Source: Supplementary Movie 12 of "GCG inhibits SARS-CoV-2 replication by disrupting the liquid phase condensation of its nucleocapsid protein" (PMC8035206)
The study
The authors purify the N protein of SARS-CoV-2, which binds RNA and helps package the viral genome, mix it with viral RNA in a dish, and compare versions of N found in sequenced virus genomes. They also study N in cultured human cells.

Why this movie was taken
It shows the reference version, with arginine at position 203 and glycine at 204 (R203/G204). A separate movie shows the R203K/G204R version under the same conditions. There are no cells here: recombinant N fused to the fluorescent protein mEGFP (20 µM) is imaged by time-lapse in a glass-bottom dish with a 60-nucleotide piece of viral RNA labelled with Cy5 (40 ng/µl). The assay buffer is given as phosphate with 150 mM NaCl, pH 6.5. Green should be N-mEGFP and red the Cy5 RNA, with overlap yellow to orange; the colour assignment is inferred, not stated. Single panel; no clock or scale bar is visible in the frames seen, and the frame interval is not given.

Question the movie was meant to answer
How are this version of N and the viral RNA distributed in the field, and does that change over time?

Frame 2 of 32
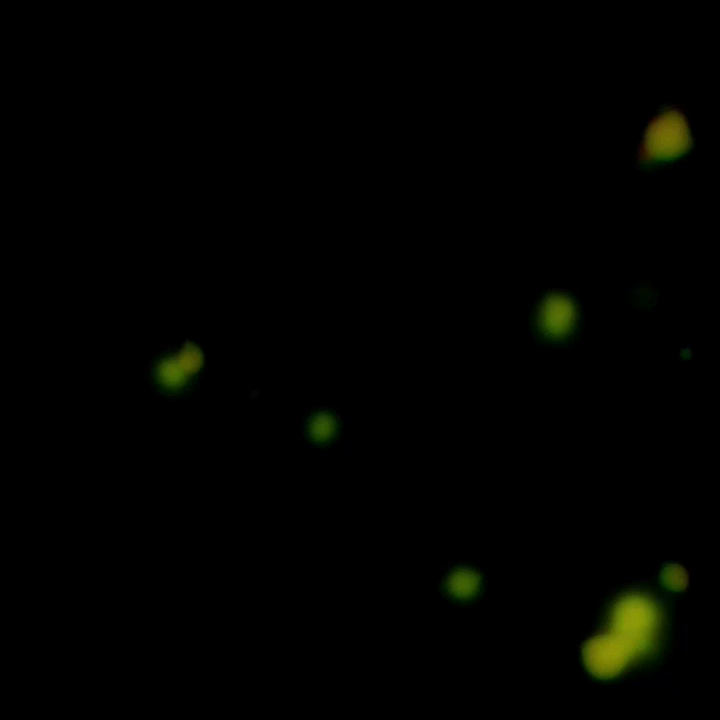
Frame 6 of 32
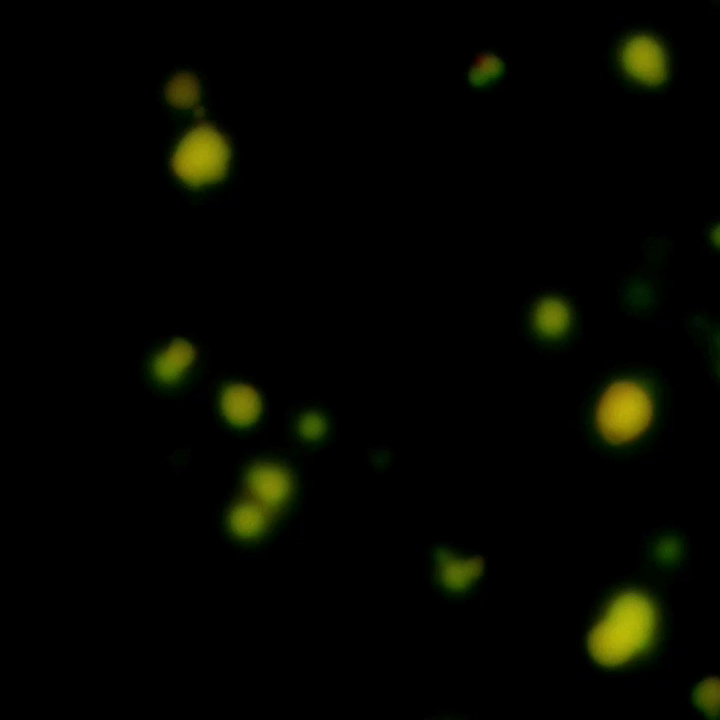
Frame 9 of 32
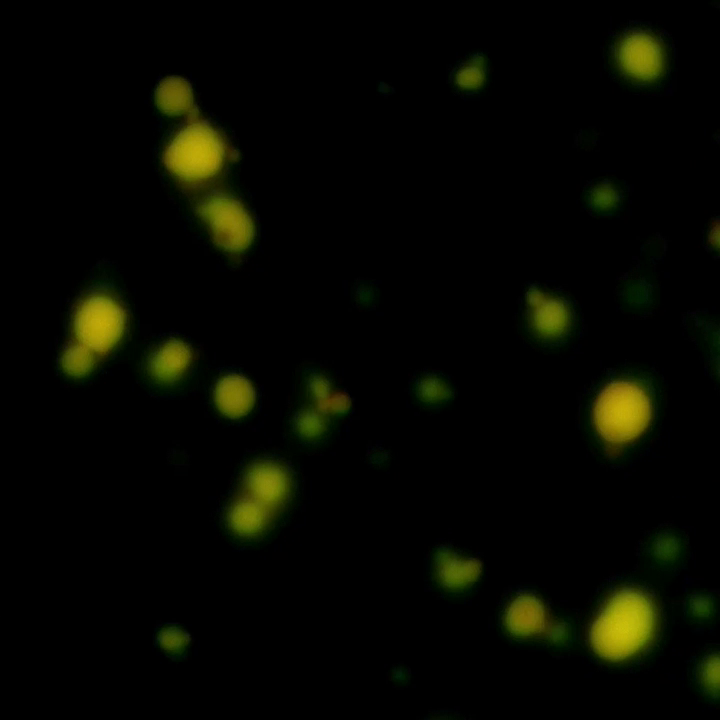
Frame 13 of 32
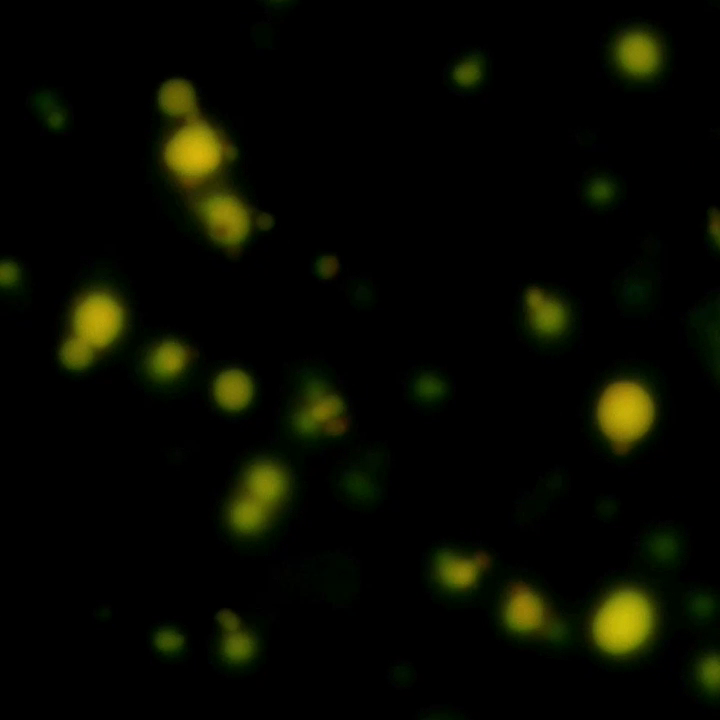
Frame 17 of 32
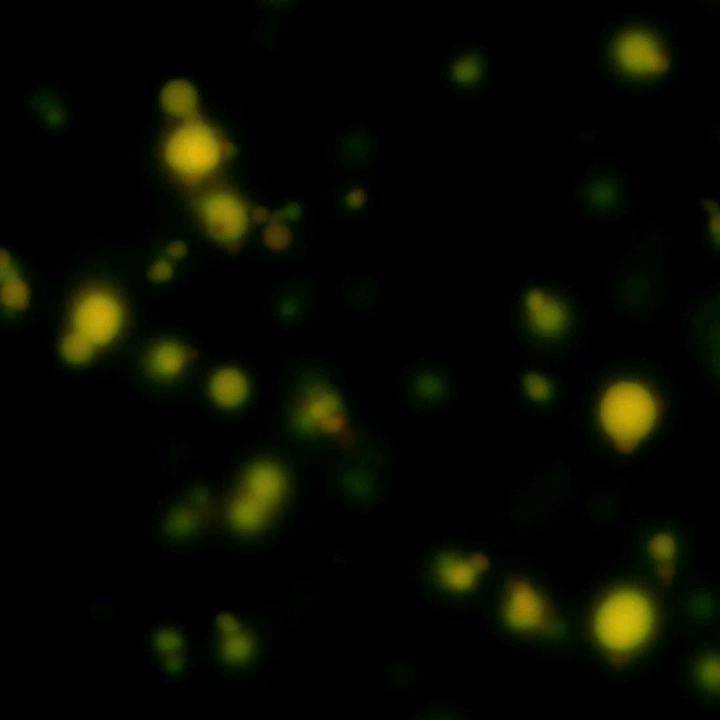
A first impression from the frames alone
Fusing N-RNA pairs of similar size relax at very different rates, the earliest-seen pair fastest. Seen: the lower-right pair, already touching at frame 2, is an oval by frame 9 and nearly round by frame 17. The left-hand pair, in contact from frame 9, is still pear-shaped at frame 32. The pair below centre, present from frame 4, keeps a waist for most of the movie and ends as a rod. Established: for simple liquid drops, relaxation time scales with viscosity times size divided by surface tension, so similar sizes should give similar times. Inference: condensates differ in material state. Possible causes are stiffening with age in solution, different RNA content, or different adhesion to glass. Three pairs cannot separate these, and the unequal lobes of the pear complicate the comparison.

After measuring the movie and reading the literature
Protein-RNA droplets merge more slowly over minutes
In three of three movies with enough pairs to test, droplets of the coronavirus N protein and RNA that are first seen stretched or touching in the early minutes tend to round up faster than those first seen so ten or more minutes later; the cause, stiffening of the droplets or growing grip on the glass, is not settled.

What cannot be tested comes first: no movie has droplets fusing away from glass, or at known contact times and ages. The cause is therefore inferred; only the rates are seen.

When liquid drops touch, surface tension rounds them, and for one material the time grows with size (established). The first reader's three pairs behave as described. The lower-right pair falls from aspect ratio 2.33 to 1.30 by frame 9 and 1.10 by frame 30. The pear goes only from 1.84 to 1.38 in 23 frames. The central pair stays at 1.49 from frame 20 to 32. Areas are similar, rates differ four- to fivefold. But the lower-right pair already touches at frame 1, the pear's lobes are unequal, and the central pair is out of focus until a jump at frames 19-20. 

Across all trackable elongated objects in Movie 12, later starts relax more slowly: rho -0.75 in green (n=12) and -0.87 in red (n=13). Green agrees in Movie 1 (-0.73, n=36) and Movie 7 (-0.72, n=13), so 3 of 3 testable movies. Movie 1 red is weak (-0.33, p=0.07) and vanishes after filtering (-0.18, p=0.41). Movie 13 has too few objects. The central pair, early but slowest, also goes against the rule.

To separate ageing from time on glass, I kept only objects that had just landed whole. Pooled, late arrivals were still slower (green rho -0.56, p=0.012; red -0.63, p=0.003), although Movie 12 green alone (-0.41, p=0.32) and Movie 1 red alone (-0.33, p=0.39) are not significant. This favours stiffening of the droplets over glass residence, without excluding pinning. Delayed neck opening adds to it: the pear's boundary lasts about ten frames, and a Movie 7 pair waits minutes. Selection of slow shapes is reduced, not removed.

The paper shows one 70-second fusion (Fig. 1d) and plots partition coefficients for the time-lapses (Figs. 3h and 4g); Supplementary Figs. 4 and 5 show stills. I found no rate or ageing analysis. The nearest paper, PMC7820290, already reports slow N-RNA fusion and, by FRAP, maturation with short RNA. What remains new is modest: a many-object fall in relaxation rate over about 5-20 minutes. Fusion by optical tweezers at known ages, away from glass, would decide.

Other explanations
Growing adhesion or pinning to glass (about 0.25 as main cause): For: glass-bottom dish; BC is a fixed rod, AR 1.49 at f20 and f32; within-object slowing. Against: newly landed objects also show the trend when pooled. Not excluded, because a later-changing glass or liquid surface could slow new arrivals too.
Delayed neck opening (contributes; about 0.5 for LH alone): For: LH boundary about 10 frames; a Movie 7 pair is adjacent from frame 3, neck clear at about 11-13. Against: slow after the neck opens.
Size or unequal lobes (about 0.1): For: LH lobes unequal, BC smaller in focus. Against: trend survives scaling by R; a smaller BC should be faster.
Focus, display or saturation (about 0.1): For: jump at frames 19-20; Movie 1 brightens and its red is weak. Against: Movie 12 is unclipped and tested outside the jump; Movie 1 green unsaturated rho -0.64, n=25.
Selection or crowding (about 0.15): For: slow shapes remain elongated, and late fields hold more clusters. Against: fresh and short-track filters keep the sign; bias reduced, not removed.
RNA content per droplet: untested; colour is confounded by display and focus.

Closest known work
Nearest: PMC7820290 (opened). Same: N + RNA droplets fuse slowly, and condensates with 17-mer RNA, initially highly dynamic, mature to slower dynamics with incubation (FRAP). Differs: in the passages read, no fusion rate against age in one field. Left as new: only that many-object shape relaxation slows over about 5-20 min with 60-nt RNA.
PMC8514506 (opened): fusion time proportional to R; cites ageing of PGL-3 relaxation. Different proteins, optical traps.
PMC10605006, PMC9371935 (opened): N-RNA phase separation; no fusion-age relation in the passages read.
PMC11788481, PMC7360371 (not opened, abstracts): arrested coalescence in simulations.
PMC8553124 (not opened, abstract): asymmetric condensates with genomic RNA.

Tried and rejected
Three pairs as sufficient evidence: rejected (contact time, focus and lobes differ). 'Earliest seen is fastest' as a rule: broken by BC and by faster neighbours. Pure focus artefact: LR and LH differ before the jump. Pure size effect: rate x R keeps the trend. First pass with tracks restarted at frame 20: replaced. Movie 1 red after filtering: negative result, kept in the account. Variant comparison with Movie 13: too few objects (2 green, 5 red). Red:green content: not measured.

